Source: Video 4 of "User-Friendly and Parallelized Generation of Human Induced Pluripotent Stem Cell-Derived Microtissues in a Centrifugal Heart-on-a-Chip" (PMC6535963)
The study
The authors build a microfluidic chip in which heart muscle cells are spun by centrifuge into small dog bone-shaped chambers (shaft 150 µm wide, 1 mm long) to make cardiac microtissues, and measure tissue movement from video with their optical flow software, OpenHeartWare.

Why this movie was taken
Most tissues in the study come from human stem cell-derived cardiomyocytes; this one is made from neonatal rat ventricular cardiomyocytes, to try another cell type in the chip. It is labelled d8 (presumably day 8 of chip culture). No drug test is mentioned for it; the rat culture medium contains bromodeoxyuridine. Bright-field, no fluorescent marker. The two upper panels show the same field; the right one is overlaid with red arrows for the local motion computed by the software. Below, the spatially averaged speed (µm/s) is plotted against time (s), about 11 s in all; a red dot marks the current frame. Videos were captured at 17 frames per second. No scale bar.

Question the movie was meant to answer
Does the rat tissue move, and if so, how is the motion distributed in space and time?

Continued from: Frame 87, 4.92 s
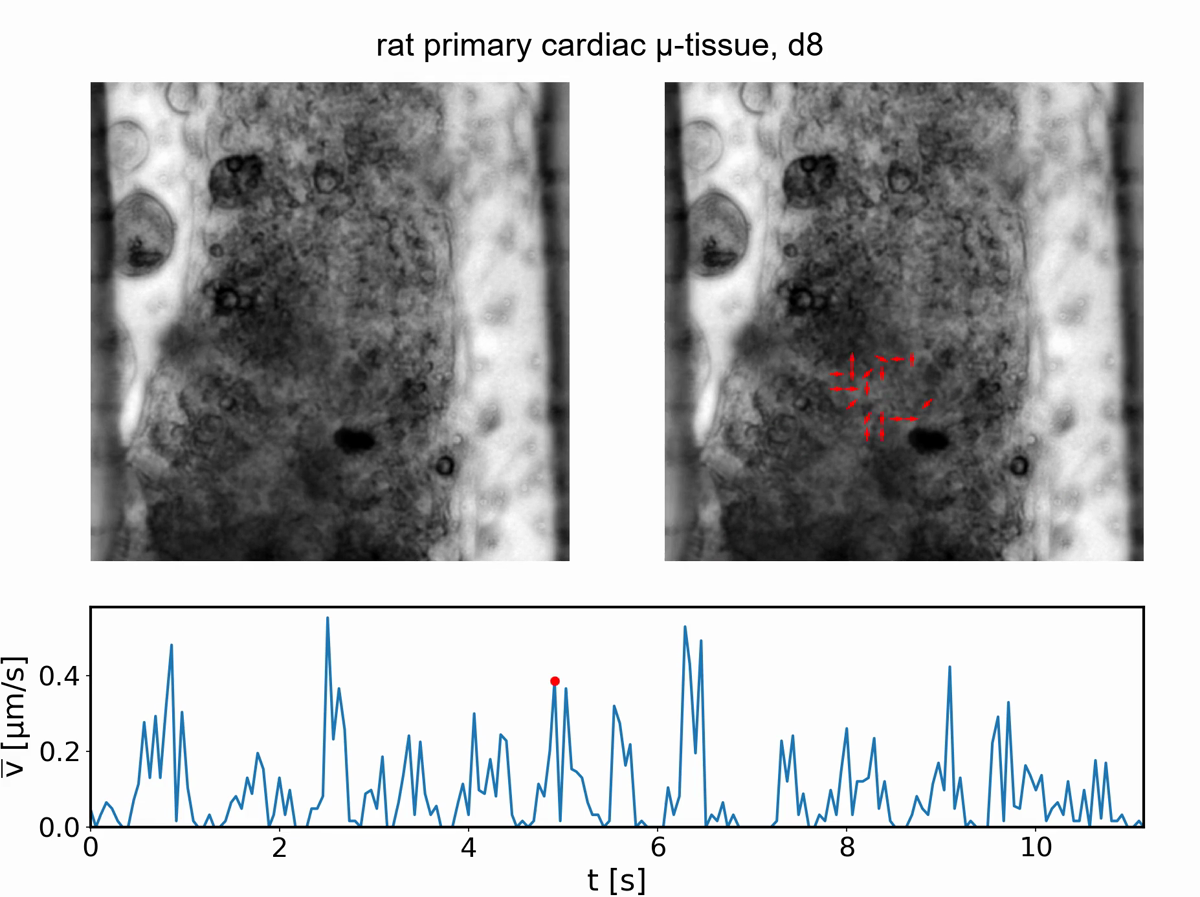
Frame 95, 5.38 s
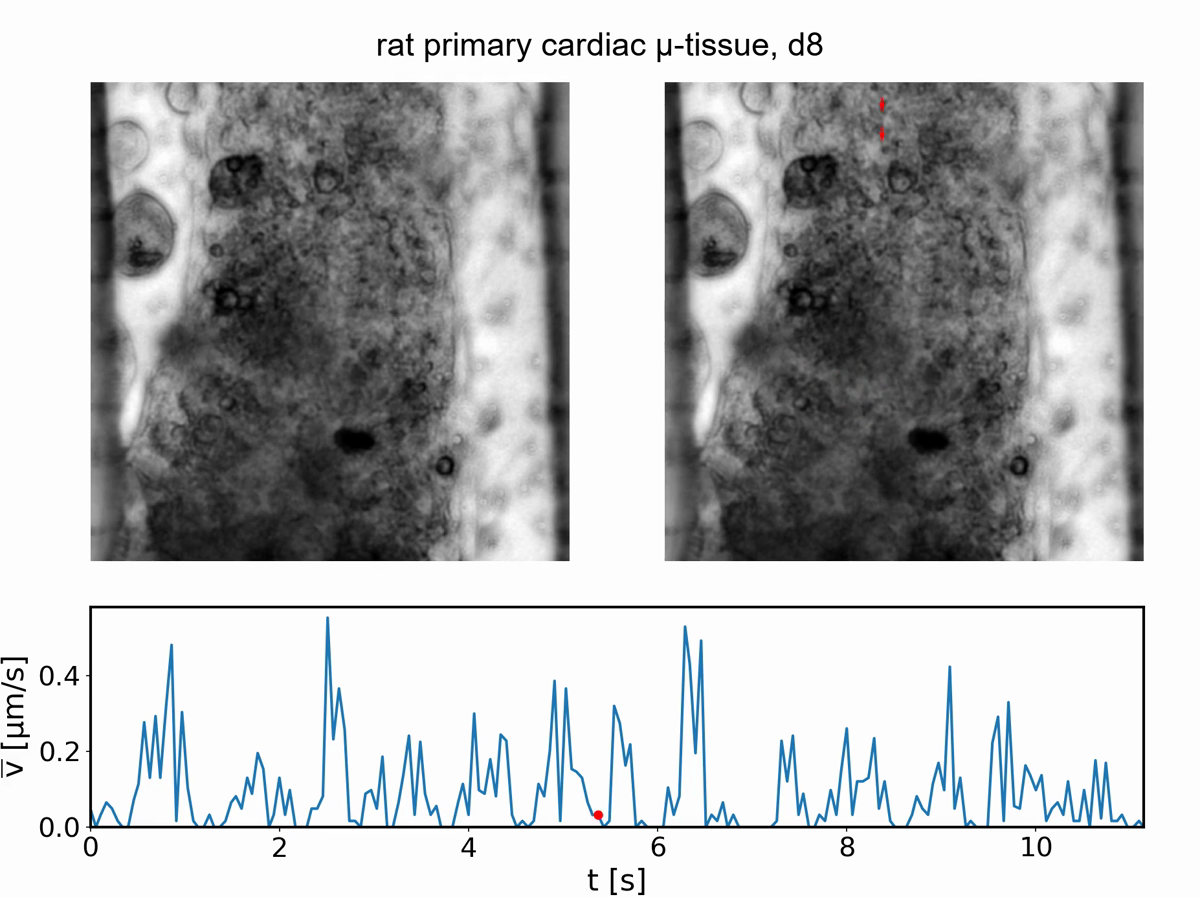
The core muscle completes a clear twitch, and as it relaxes the gapward patch beats beside it. Mean speed falls from about 0.38 µm/s to nearly zero by 4.98 s and rebounds to about 0.37 µm/s at 5.03 s, when the core vectors reverse at every shared position. The tissue is most displaced at about 5.03 s, keeps little more than half of that one frame later, and by 5.15 s holds only about a seventh. Shortening and return therefore take about 0.2 s in all, much as in the marginal twitch.

The shoulder near 0.15 µm/s that lasts until about 5.3 s is not a slow tail of this relaxation. Its vectors lie farther from the dark inclusion, toward the debris-containing gap, and the gapward patch there reaches peak displacement near 5.26 s, again about 0.9 s after its last beat. The two neighbours thus twitch within about a quarter of a second without merging, and with different intervals: about 0.9 s for one and 4 s for the other.

The far-end site shortens feebly near 5.15 s, and two strand-aligned vectors at 5.38 s, at about 0.03 µm/s, are close to noise.

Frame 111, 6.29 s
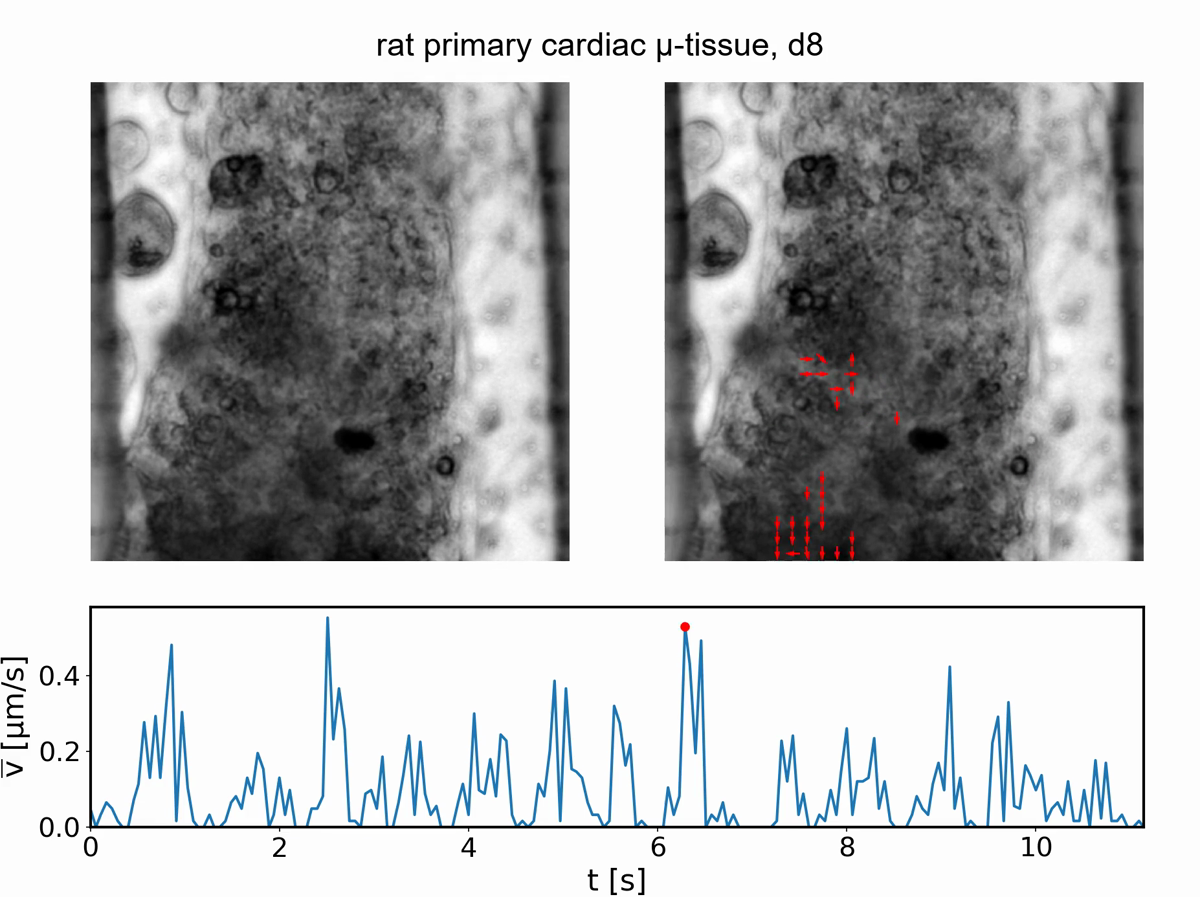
The marginal muscle twitches again, then falls silent before the gapward patch and the dense end contract together, which strengthens the case for several partly independent contractile groups. At 5.55 s vectors line up along the edge around the small ring-like body, in the same arrangement as in the twitch at 2.52 s, about 3 s earlier. Mean speed is lower this time (about 0.32 µm/s), and by 5.66–5.72 s every shared vector has reversed, so this is again shortening and re-lengthening; the displacement is about three-quarters of the earlier one.

After stillness at 6.01 s, a few vectors appear near the core at 6.12 s. By 6.29 s the gapward patch has started its next beat, about 1 s after the last, and a larger group of dense-end vectors has joined in, mostly pointing along the strand away from the core. Mean speed reaches about 0.53 µm/s, yet the margin stays quiet.

The dense end also moved slightly with the gapward patch at 4.35–4.41 s, so they may be intermittently coupled, electrically or by mechanical tugging. Other gapward beats, as at 5.26 s, left the dense end still, so any link is unreliable, and chance overlap remains possible.

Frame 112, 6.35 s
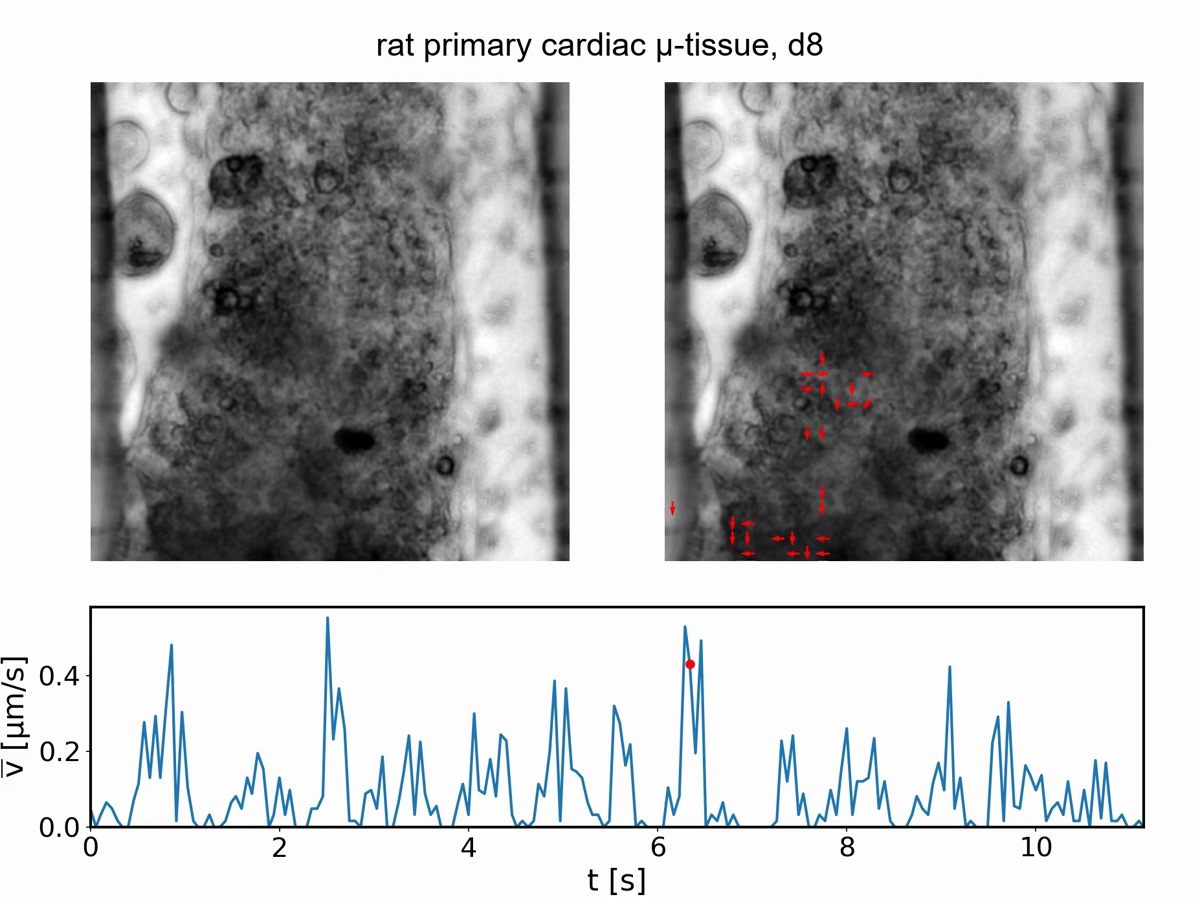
The gapward patch and the dense end keep moving together for a second frame, probably still in the same contraction, since no ordered reversal has appeared. Mean speed eases only from about 0.53 to 0.43 µm/s. In the dense end, motion now reaches farther toward the margin by the debris-containing gap, and vectors that mostly followed the strand are now split between lengthwise and sideways. Cells nearer that margin may be shortening slightly later and pulling their neighbours across the strand. However, the arrows are nearly all axis-aligned, so a small change in an oblique movement could look like a sharp turn.

Two vectors also appear between the groups, pointing toward the dense end, as do several in the gapward patch. This modestly favours mechanical tugging as part of the link, though electrical coupling is not excluded. The ring-body margin and the far end stay quiet, so this large burst still involves only part of the muscle.

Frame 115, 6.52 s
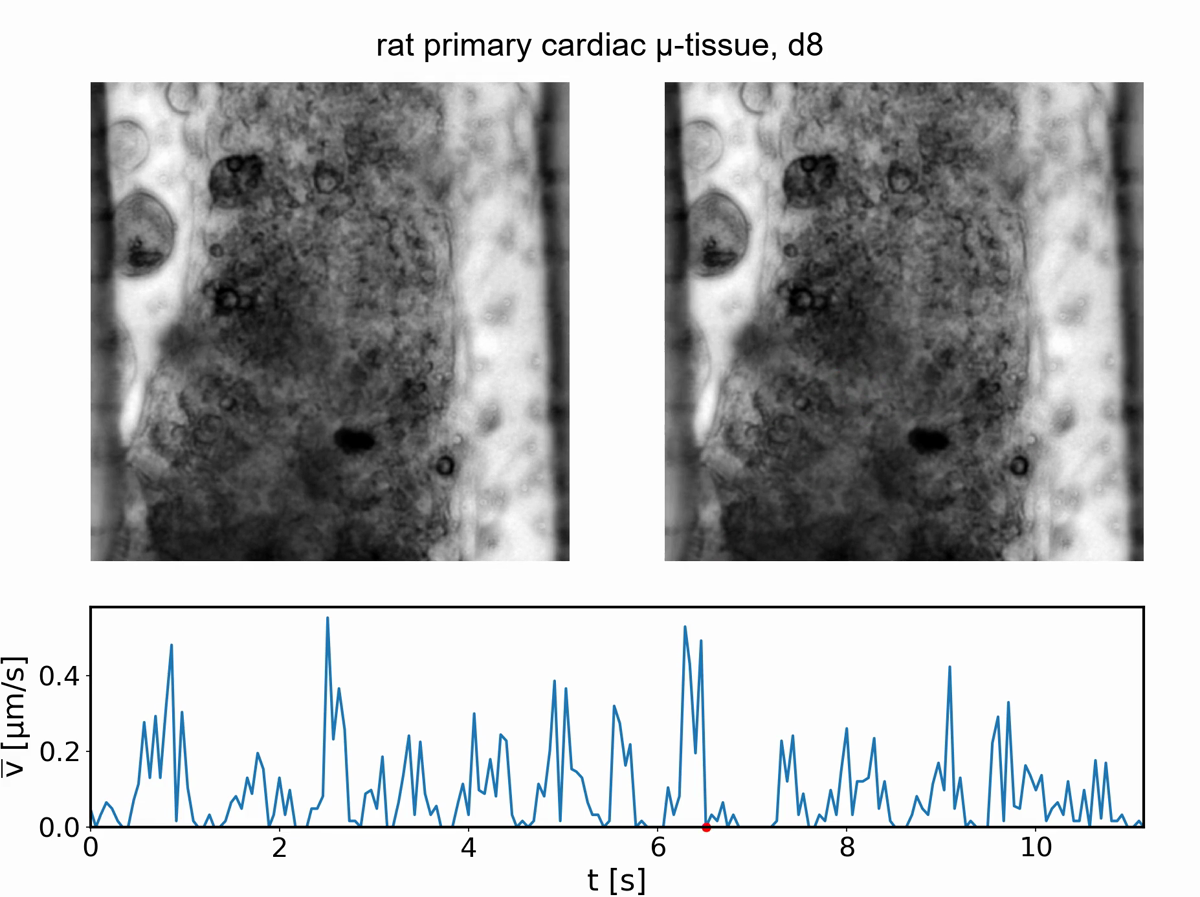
The dense end, the linking tissue and the gapward patch complete a twitch by springing back together, supplying the ordered reversal missing a moment ago. Mean speed dips to about 0.19 µm/s at 6.41 s, when several dense-end vectors have already turned toward the core. At 6.47 s it rebounds to about 0.49 µm/s, and wherever a vector recurs from 6.35 s its direction is now opposite.

The tissue reports the same event. At 6.41–6.47 s the dense end is displaced away from the core, and the linking tissue moves the same way by about half as much, so muscle in the dense end or beyond the field probably pulled this tissue toward itself, then released it as its sarcomeres relaxed. The gapward patch meanwhile repeats the inward pattern of its earlier beats, so it also contracts by itself. The chamber wall stays put throughout, so image jitter does not explain the movement.

All vectors are gone by 6.52 s, though roughly two-fifths of the dense-end displacement still remains. The return is almost as brisk as the outward stroke at first, suggesting that elastic recoil aids relaxation.

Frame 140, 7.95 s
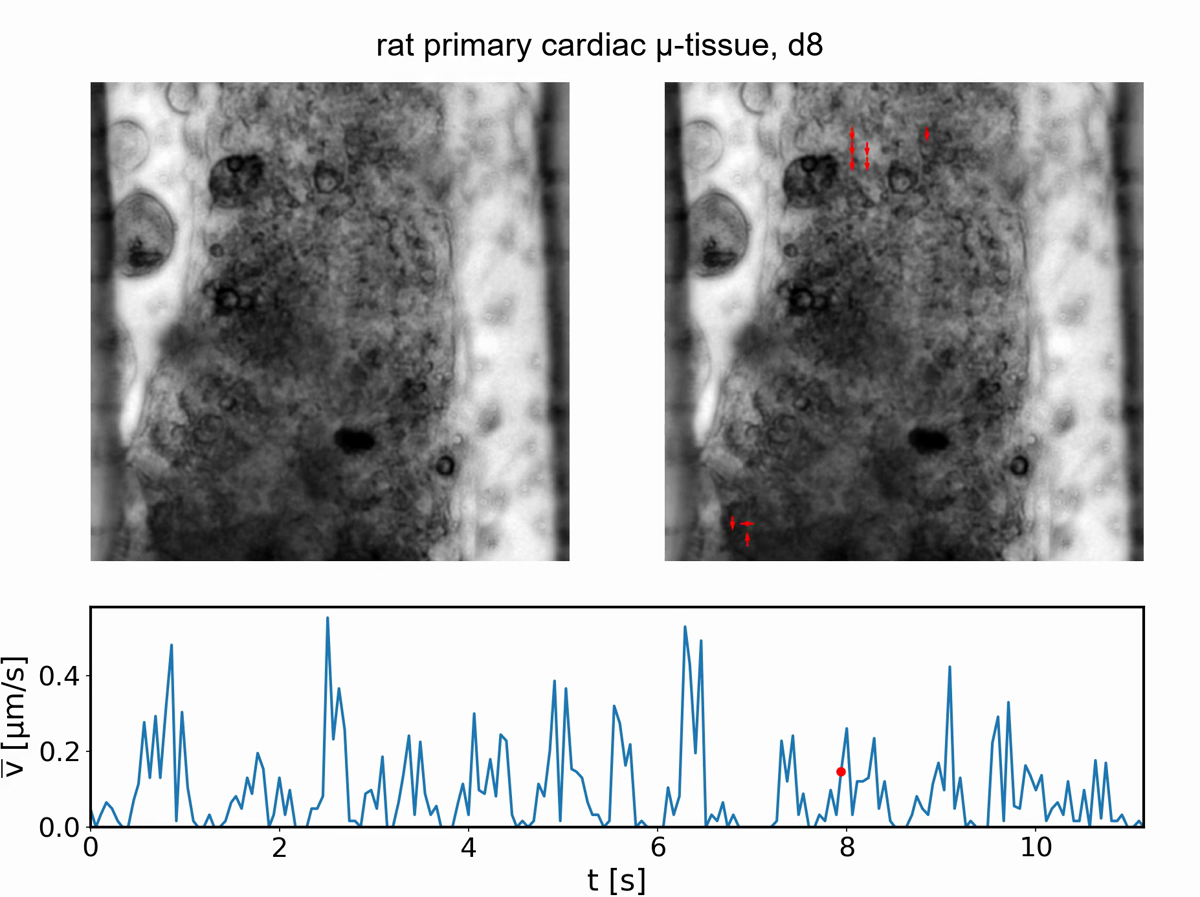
After the large twitch the muscle stays quiet until the gapward patch beats again, and the far end then starts to move. Apart from a few small blips until about 6.85 s, mean speed stays at zero until about 7.2 s, the longest stretch without detected motion so far. The pause is not an arrest: the gapward patch reaches peak displacement at about 6.41 s and again near 7.44 s, an interval of about 1 s, close to its usual pace. The tissue looks silent because the other groups happen to rest in that interval. The lack of vectors during the pause also suggests that the denser clusters elsewhere are real motion.

The burst of about 0.24 µm/s at 7.3–7.45 s is this gapward beat, the largest so far: its vectors at 7.32 s have nearly all reversed by 7.44 s, and a few remain at 7.50 s. The far-end site shortens feebly at about 7.3 s.

By 7.95 s, strand-aligned vectors return beside the large vesicle-like body, mostly pointing toward the core, while the core and ring-body margin stay still. Three mixed vectors near the wall at the dense end may be weak twitching or noise.

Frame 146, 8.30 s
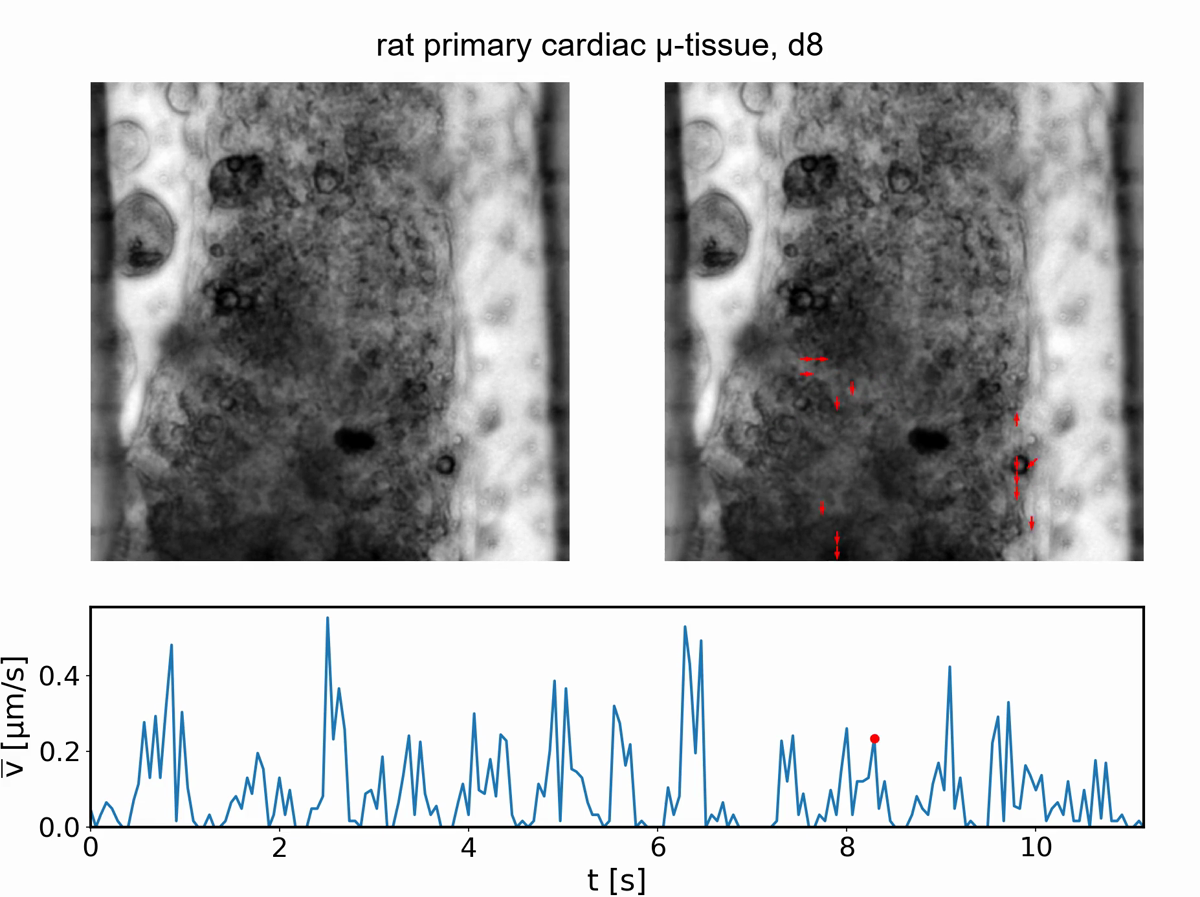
The far-end muscle completes a brief stroke and activity passes to the ring-body margin, again as separate patches rather than one beat. At 8.01 s more than a dozen vectors beside the large vesicle-like body line up along the strand, mostly toward the core, and mean speed reaches about 0.26 µm/s. The far-end tissue is at first pulled slightly away from the core, then carried past its resting place toward it, peaking near 8.12 s, and is nearly back by 8.24 s. The return is too gradual to give many vectors.

From 8.12 s the ring-body margin twitches, about 2.6 s after its twitch at 5.55 s and roughly 5.6 s after the one at 2.52 s. Its vectors at 8.12 s point along the edge as in those twitches, and by 8.24 s all that recur have reversed, so this is another shortening and return, with roughly 40% of the displacement seen at 2.63 s. Intervals of 3.0 and 2.6 s hint at a slow pacemaker of its own.

By 8.30 s a few vectors in the gapward patch, pointing inward as before, plus some in the dense end, raise mean speed to about 0.23 µm/s: its next beat is starting.

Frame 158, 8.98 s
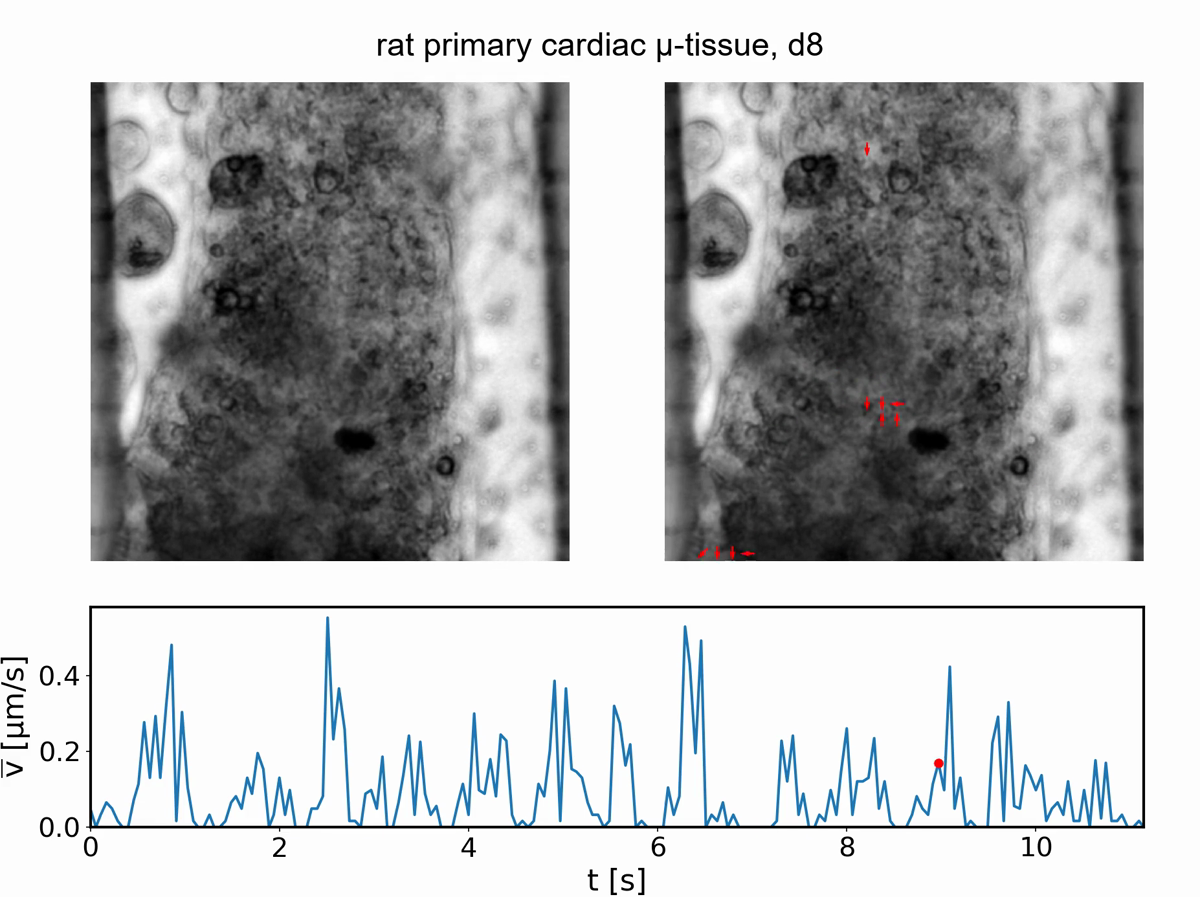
The gapward patch completes the beat that began at 8.30 s, and after a short rest the core stirs weakly. The patch is most displaced at about 8.41 s, roughly 1 s after its last beat; by then its few vectors, which pointed inward at 8.29 s, point outward, so it is already turning to relax. The few dense-end vectors also seem to point back toward the core, possibly a small recoil. The ring-body margin shows no vectors by 8.41 s. By 8.53 s the tissue is still, and it remains so at 8.64 s.

At 8.75 s a small group moves where the strand meets the chamber wall, and the tissue there is displaced until about 8.87 s. Motion appeared there at 3.95 s too, so this is probably a weak contractile site, or an adhesion being tugged.

By 8.98 s five vectors cluster beside the dark inclusion, with a few at the dense end's wall-side corner, and mean speed is about 0.17 µm/s. The core last gave a full twitch at about 5 s; this movement is far smaller and off the gapward patch's rhythm, so it may be a partial contraction of a few core cells.

